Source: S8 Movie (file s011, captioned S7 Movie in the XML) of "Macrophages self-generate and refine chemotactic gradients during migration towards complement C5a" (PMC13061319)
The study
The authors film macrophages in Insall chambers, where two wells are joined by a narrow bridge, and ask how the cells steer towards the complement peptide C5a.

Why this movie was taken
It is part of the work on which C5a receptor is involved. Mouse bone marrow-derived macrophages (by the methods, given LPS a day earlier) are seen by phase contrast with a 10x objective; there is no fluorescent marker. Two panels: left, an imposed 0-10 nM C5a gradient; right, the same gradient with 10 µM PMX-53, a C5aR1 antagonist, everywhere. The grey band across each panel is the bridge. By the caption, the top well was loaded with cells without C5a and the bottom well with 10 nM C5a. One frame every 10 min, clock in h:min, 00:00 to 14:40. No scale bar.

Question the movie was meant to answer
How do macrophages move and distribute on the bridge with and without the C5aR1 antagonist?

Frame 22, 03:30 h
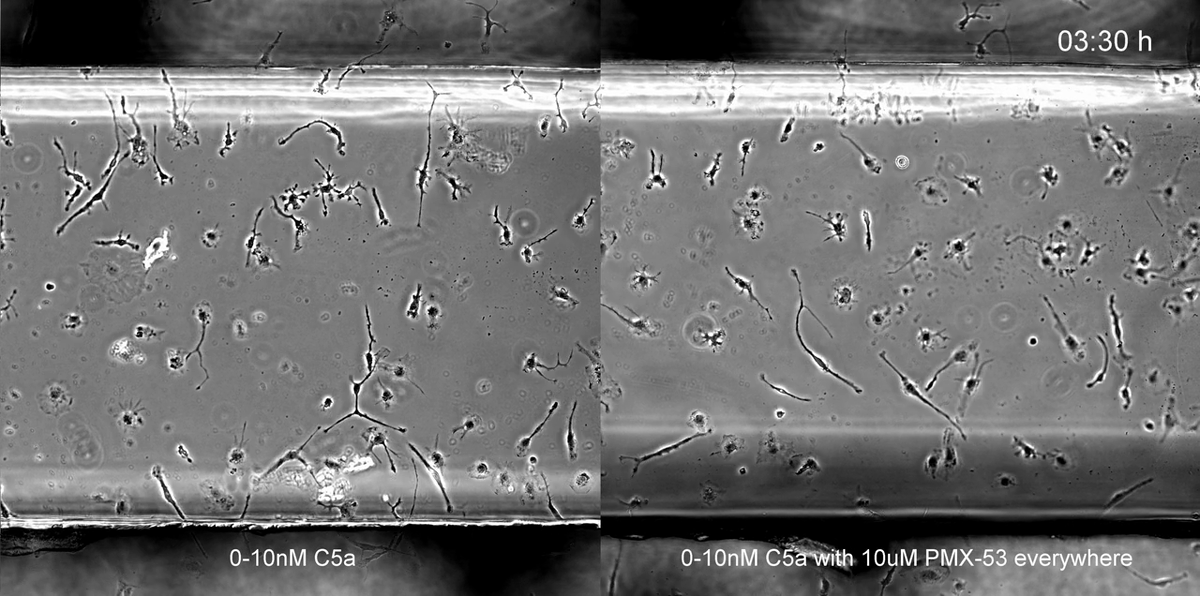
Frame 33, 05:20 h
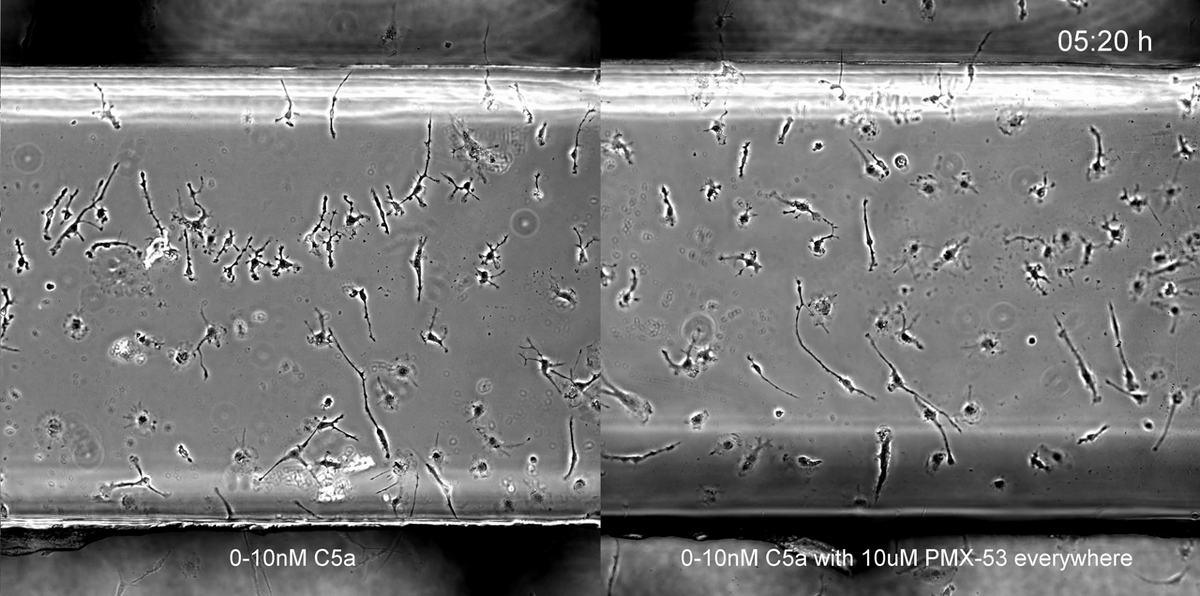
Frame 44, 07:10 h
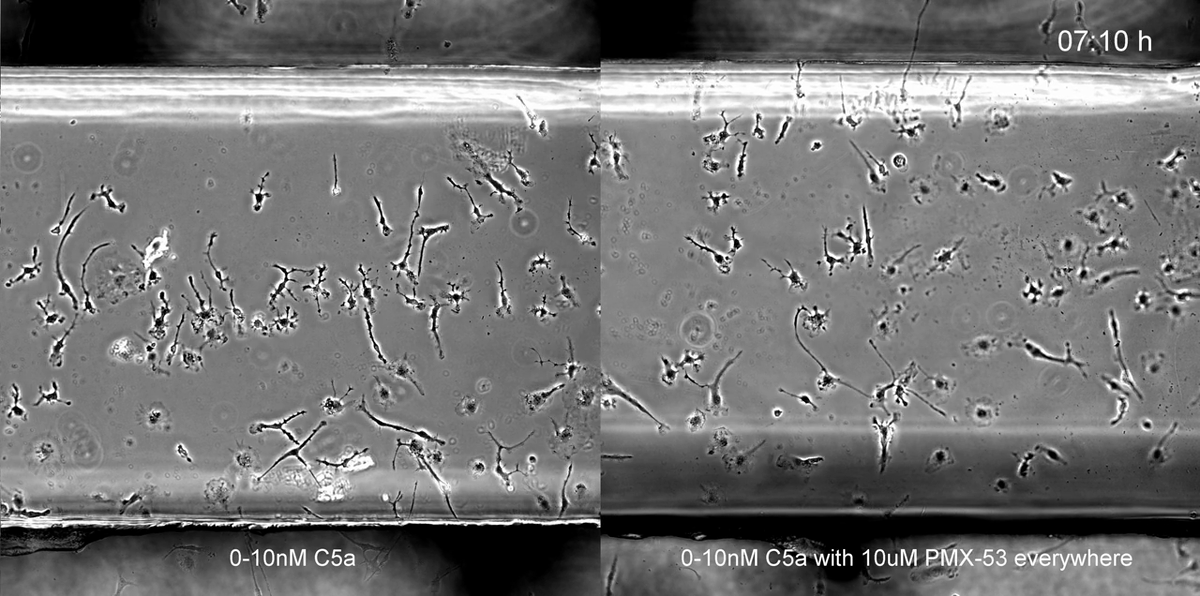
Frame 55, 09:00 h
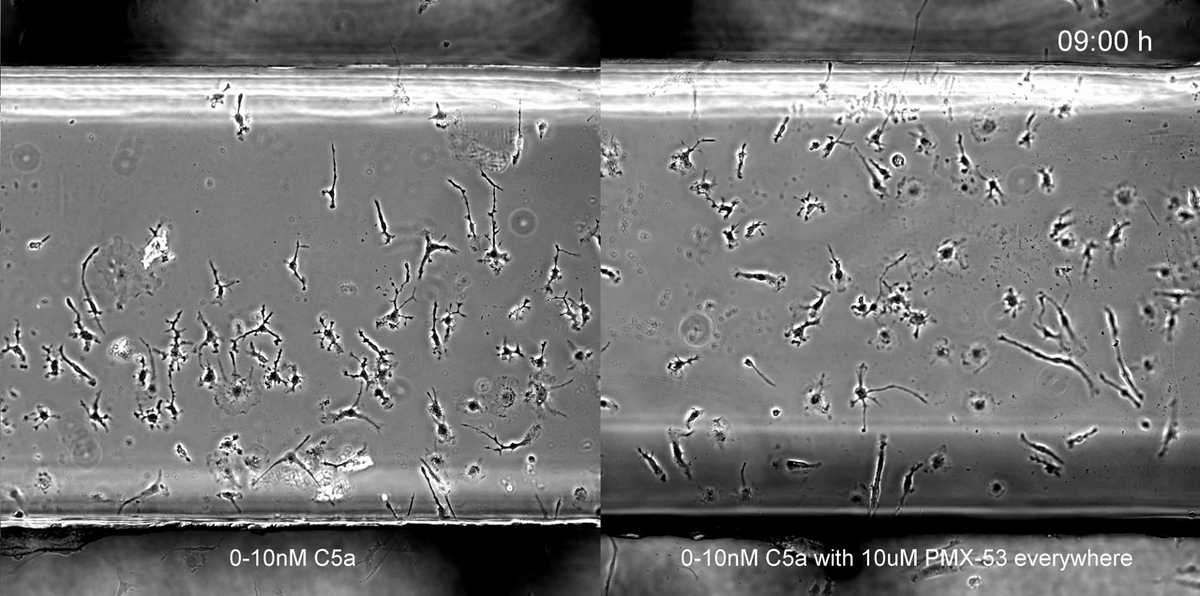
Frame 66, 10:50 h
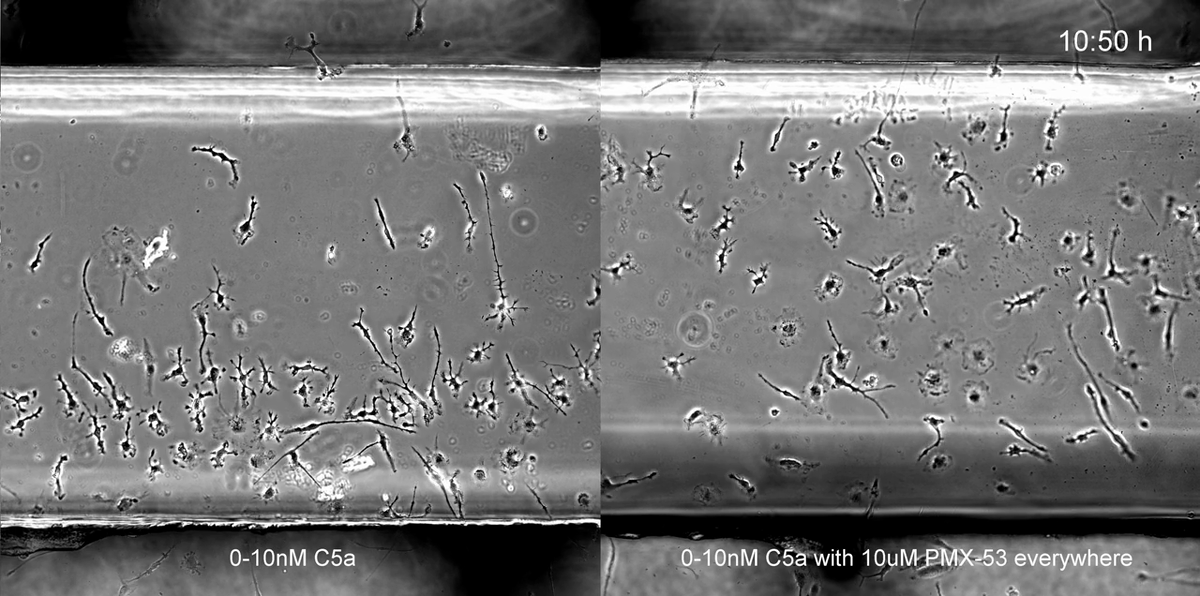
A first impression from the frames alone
Macrophages condense into a travelling band with a nearly cell-free rear, while cells already ahead of it in the same imposed gradient steer poorly. Seen: cells scattered at different depths in the cell-well third align by 05:20, cross mid-bridge together and leave few cells behind, while cells nearer the C5a well cross at mixed angles, reverse or flatten until the band reaches them. Inference: a passive linear gradient should guide cells at all depths, and inward spreading should not empty the rear. Coherence only at the band suggests a locally sharpened cue, through C5a uptake or degradation or a relayed secondary attractant. Saturation ahead of the band is an alternative.

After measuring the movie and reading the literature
Macrophages ahead of a migrating wave steer poorly
On one bridge with a ready-made C5a gradient, macrophages gathered into a moving band and cells ahead of it steered less well than cells in or behind it, which fits cells eating the signal, although the signal was not imaged and whether the band wakes up the cells ahead is unproven.

The strongest claim I keep is narrow. On one bridge, macrophages ahead of the travelling band steer less well than those in it: index 0.20 over 52 tracks more than 150 px ahead, 0.37 over 52 tracks at 50-90 px, 0.67 over 85 tracks in the band. What speaks against a clean reading comes first. At fixed depth the ahead-band difference survives correction in only 1 of 4 depth bins, and band position barely beats depth as a predictor within frames 23-70 (R2 0.049 vs 0.042). No other opened movie has residents ahead of a band to repeat it.

The band itself is solid. Its ridge moves from y=194 to 417 px between frames 23 and 71, and the top depth bin thins from 13 tracked cells to 3; the rear is sparse, not empty. A band also crosses in S4 and in the C5a half of S1 (2 of 2 movies), not in the no-C5a half. The one PMX-53 panel has no early band but gathers cells at mid-bridge after about 15 h, possibly a slowed wave (inference).

The first reader's "coherence only at the band" is wrong: cells more than 90 px behind keep an index of 0.61-0.69 (70 track entries in two bins). This differs from the undirected rear known in Dictyostelium.

Whether the band's arrival switches residents is unproven. Of 16 tracks, 15 speed up against the preceding two hours, but that baseline is partly selected; the earlier baseline gives p=0.058 (n=14), and sham fronts rise in 12 of 18 and 12 of 15 tracks. By eye 2 of 5 tracks look convincing. Halo rises in 19 of 25, perhaps from crowding.

The best explanation, inferred and not seen, joins what the reader set apart: the wave takes up C5a and sharpens the gradient, while cells ahead sit above Kd (2 nM in the authors' model). The authors show C5a lowered in an imposed gradient and C5aR1-dependent uptake. Fixed-depth saturation, sluggish residents or identity swaps, contact and relay are not excluded.

The paper reports and models the imposed-gradient wave and pools the cells of this experiment in Fig 6 without separating those ahead. The same group already noted in melanoma that cells ahead of the main group ignore an external gradient and explained source-side saturation in Dictyostelium. What is left is a measured macrophage example and an untested idea of bystander recruitment.

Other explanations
1. FIXED-DEPTH SATURATION of a passive gradient: about 10% as sole cause. For: PMX-53, without an early band, also steers better near the cell well (frames 67-88: 0.65, 0.54, 0.40, 0.40, 0.15, 0.17 by depth), and depth predicts steering almost as well as band position. Against: at y 260-320 the index goes from 0.22 (early) and 0.34 (ahead) to 0.73 in the band; a passive gradient should pile cells up at a depth rather than make them travel (inference).
2. TWO POPULATIONS (sluggish residents, fitter arrivals) or identity swaps: about 12%. For: fraction moving is 0.59 far ahead and 0.90 in the band; at least 1 of 5 tracks viewed may be a swap and 1 of 5 stays put. Against: 2 of 5 seem to change and join.
3. RELAYED SECOND ATTRACTANT or ATP as main cue: about 5%. Against: authors report no LTB4 by mass spectrometry and faster chemotaxis with apyrase. A helper role is not excluded.
4. CONTACT or crowding by arriving cells: about 5%. For: the index rises mostly within about 50 px of the peak, so touch and a steep cue are not separated.
5. TIME-ONLY maturation of cells or gradient: about 3%. Time alone predicts nothing (R2 -0.005 to 0.008), and within single time windows cells far ahead steer worse than the band.

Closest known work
PMC4196730 (passages opened), nearest: melanoma and LPA in Insall chambers. It states that cells ahead of the main group do not respond even when an external gradient is applied, presumably because LPA is homogeneously high there. Same: the finding and its explanation. Different: cell type, attractant, a remark rather than a measurement.
PMC4794234 (passages opened): Dictyostelium; a dense directional front, cells behind undirected (abstract); Fig 7 has cells spread evenly over an imposed-gradient chamber, those nearest the source saturated. Differs: here the rear cells still steer.
PMC7066204 (passages opened): simulated imposed versus self-generated gradients, saturation and delay.
PMC13061319 (source, opened): the imposed-gradient wave in this system.
Abstract only: PMC12403085, PMC5665449.
LEFT AS NEW: numbers for macrophages and C5a on one bridge (index 0.20 far ahead, 0.67 in the band, 0.61-0.69 far behind), and an unproven hint that residents are recruited as the band arrives.

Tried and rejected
First residents test: 17 paired tracks, 3.7 to 8.3 px/h, p=0.21; straightness 0.12 to 0.22, p=0.33. My first report wrongly called these all short tracks. A check, unrestricted crossings: 3.6 to 14.4 px/h, n=18, p=0.012, but that includes crossings of a front line extrapolated to before the band existed; a check removes them and gives p=0.058. A check's earliest version: 24 pairs, p=0.065. Sham fronts: a check early sham p=0.027 with the near baseline; a check early sham p=0.034. Onset listing: many onsets come far ahead of the front, so onset does not demonstrably follow the band. Halo ahead vs behind is not significant where tested (p=0.61, 0.07, 0.05). Steering behind the front in S4 is flat to mildly lower (frames 51-70: 0.60-0.69 near the edge, 0.45-0.49 at 180-400 px behind; frames 71-90: 0.46-0.60 without a clear fall), so the paper's "decreased chemotaxis behind" is only weakly seen there; S4 registration was poor. Ring registration of the PMX-53 panel failed, so the top debris was used. S8 and main frames are not pixel-aligned (correlation at most 0.37); same experiment judged by eye.

